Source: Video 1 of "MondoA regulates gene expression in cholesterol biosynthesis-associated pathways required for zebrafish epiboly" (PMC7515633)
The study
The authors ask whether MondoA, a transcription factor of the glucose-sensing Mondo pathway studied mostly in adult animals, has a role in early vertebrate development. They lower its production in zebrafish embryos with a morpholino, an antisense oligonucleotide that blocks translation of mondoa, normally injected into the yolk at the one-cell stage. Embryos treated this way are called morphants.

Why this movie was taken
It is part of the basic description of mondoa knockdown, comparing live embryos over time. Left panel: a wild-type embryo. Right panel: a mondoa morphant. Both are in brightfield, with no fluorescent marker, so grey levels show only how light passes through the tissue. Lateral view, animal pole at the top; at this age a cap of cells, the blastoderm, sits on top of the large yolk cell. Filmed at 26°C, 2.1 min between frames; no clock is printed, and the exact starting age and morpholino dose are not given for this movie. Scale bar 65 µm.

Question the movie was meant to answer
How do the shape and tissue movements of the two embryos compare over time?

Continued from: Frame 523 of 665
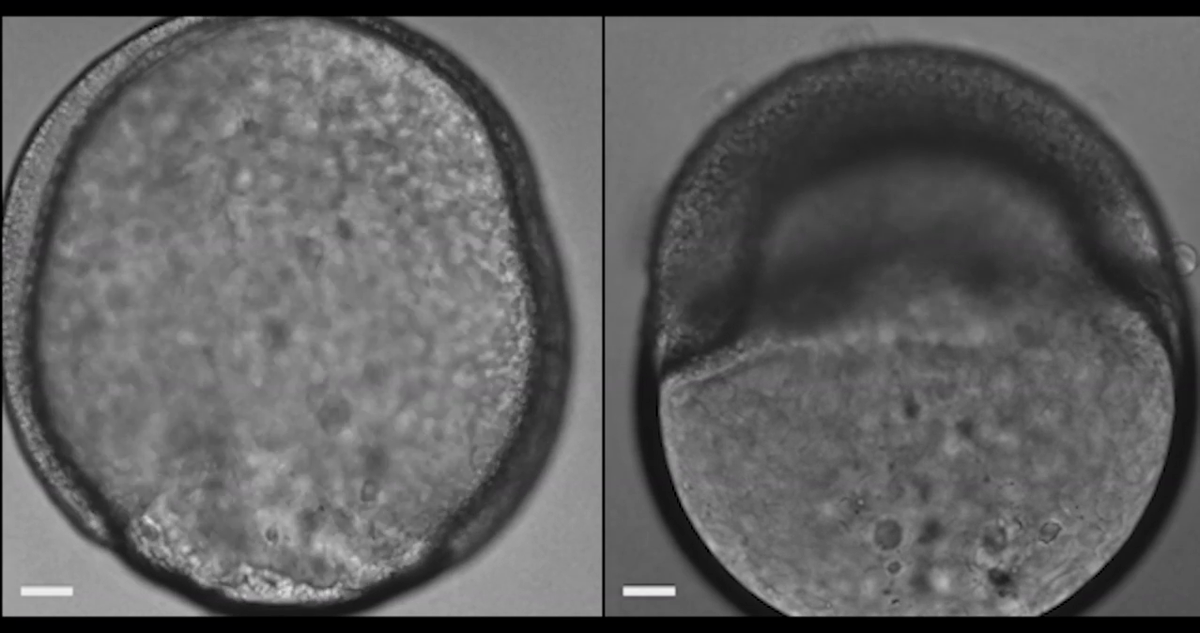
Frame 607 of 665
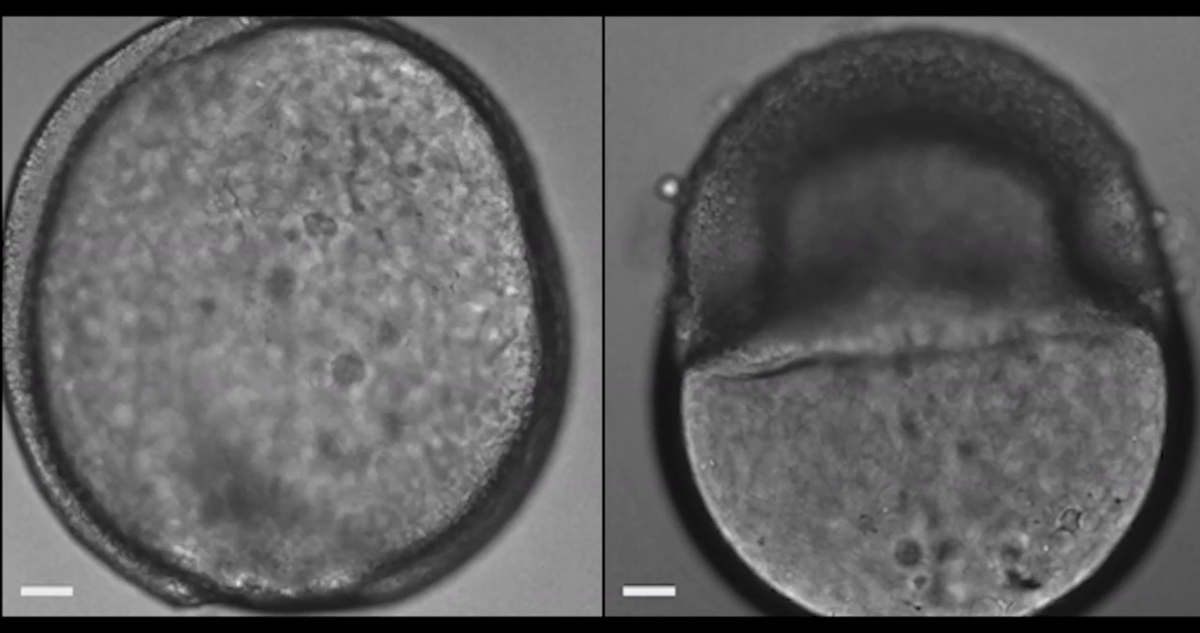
The wild-type embryo is nearing yolk closure, probably about 90-95% epiboly. Over about 47 minutes its flank margins travel another 95-145 µm, shrinking the exposed vegetal yolk to a small patch. Past the equator, circumferential shortening of the yolk-layer actomyosin band can act like a purse string. Large inclusions move about 50 µm animalward, while a blurred dark patch moves vegetally, so the patch probably belongs to thickened marginal tissue rather than yolk. One flank wall is thickening near the animal pole, perhaps axial tissue gathering dorsally, though internalisation and axis identity remain unresolved.

The morphant's rim constricts without advancing: it narrows by roughly 40-45 µm, partly in an abrupt step, as a crease spreads across the near side. Its animal surface rises and its yolk dome narrows between thick flanks, as though squeezed in two. Yolk inclusions near the midline shift vegetally while one near a flank moves animalward, so the yolk is turning or flowing as well as being squeezed. This strengthens the case for marginal contraction, probably actomyosin-based; premature contraction of the yolk-layer ring squeezes embryos in this way after nrz knockdown (PMC4632309). Because the rim has not passed the equator, ring shortening should not help it descend. Contractility thus appears to persist while deep-cell spreading fails; brightfield cannot show by which route.

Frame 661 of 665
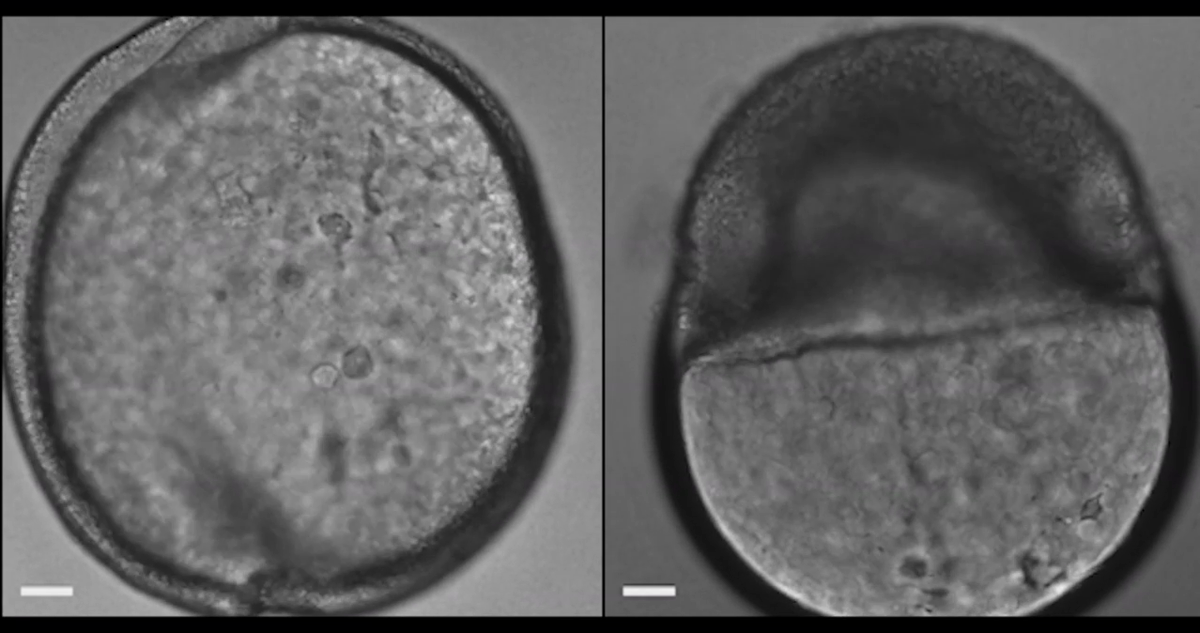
The wild-type embryo has essentially finished epiboly: the two margins, about 250 µm apart half an hour earlier, draw together into one notch at the vegetal pole, hiding nearly all the exposed yolk, though complete closure cannot be confirmed. The large yolk inclusions move only about 10-15 µm, so opposing yolk movement fades as the ring runs out of path. The dark marginal patch becomes a diagonal band toward the closure point, compatible with tissue gathering for the tailbud. One wall thickens into a blunt wedge near the animal pole, on the same flank that bulged inward at the rim near shield stage. Anterior axial tissue is probably gathering there, so this side is probably dorsal.

The morphant still fails to spread. Its rim crease deepens and one flank margin rises about 20 µm, while yolk inclusions on the two sides keep moving in opposite directions, so turning of the yolk or embryo may explain that rise. Near the end the yolk dome collapses on one side between two consecutive images, and its visible crest drops by about 40 µm. The vegetal yolk does not move at that moment, so deep cells probably slumped over the crest rather than the whole yolk being squeezed vegetally. Defective yolk-layer microtubules remain a possible cause of the failed spreading, untested here. The embryo stays intact, favouring failed epiboly over disintegration.

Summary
The zebrafish blastoderm must thin and spread over its yolk cell. From other work, deep cells intercalate while yolk-layer microtubules and an actomyosin band draw the margin vegetally. Both embryos start as thick caps on nearly flat yolk. The wild type domes by about 0.9 h (frame 97) and becomes a thinning cup by 1.4 h (147), as yolk streams animalward. Its rim thickens on one flank near shield stage (2.6 h, 277). The margin spreads clearly by 3.1 h (331), covers about three quarters of the yolk by 4.1 h (441) and converges near the vegetal pole by 6.2 h (661), while the wall near the animal pole thickens on the same flank. The morphant domes slowly, taking about 3 h to raise its yolk as far as the wild type does in half an hour, and its margin advances little. Brief twitches pinch its rim at about 2.7 and 3.1 h. From about 4-5 h its flanks thicken and its rim constricts and creases, but the embryo stays intact. Times assume 2.1 min per acquired image, since each image is repeated three or four times in the file. They fit a normal wild-type pace at 26°C.

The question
The movie answers clearly for these two embryos. They begin alike (frame 1), then diverge: the wild type domes, thins and nearly encloses its yolk (147, 331, 441, 661), whereas the morphant keeps a thick cap, domes slowly and fails to advance its visible margin past the yolk's widest region. Its late rim constriction (661) shows that it does not merely repeat the wild-type sequence slowly. The movie only partly addresses MondoA's role. It shows one embryo per condition, without a visible control morpholino or rescue, so specificity and variability remain open. Brightfield cannot say whether deep cells, surface layer or yolk syncytial layer fails. A companion movie of the study (Video 7) marks surface-layer nuclei beyond the stalled deep-cell edge in another morphant, so the visible arrest may be mainly of the deep cells.

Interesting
1. The morphant rim twitches (295, 337), then constricts without descending (441 to 661). Contractility may persist, or be premature, while deep-cell spreading fails. Zebrafish betty boop mutants make abrupt movements before their margin constricts at half coverage (PMC2652113), and nrz knockdown releases yolk-layer calcium and contracts the ring early (PMC4632309). The constriction is clear; actomyosin as its cause is moderately likely. Image calcium, myosin and yolk-layer microtubules, laser-cut the band, and inject the morpholino or mondoa mRNA into the yolk syncytial layer alone.

2. Wild-type yolk moves animalward in sequence: upper fissures from the start of doming, vegetal inclusions only as the rim approaches. The inclusions become pointed (441), then look rounder (661); the morphant's stay round and nearly fixed through 441. Advancing tissue may transiently shear the yolk. I am fairly sure of the movement, less of the cause. Track injected beads in three dimensions.

3. The morphant's flanks bulge inward although its margin stalls (441, 661). Deep cells may be internalising or piling up without epiboly, or the squeezed yolk may simply mould them. A companion movie (Video 5) follows one cell internalising in another arrested morphant, which favours internalisation, but here confidence is low. Track labelled nuclei by light-sheet microscopy and stain for tbxta and gsc.

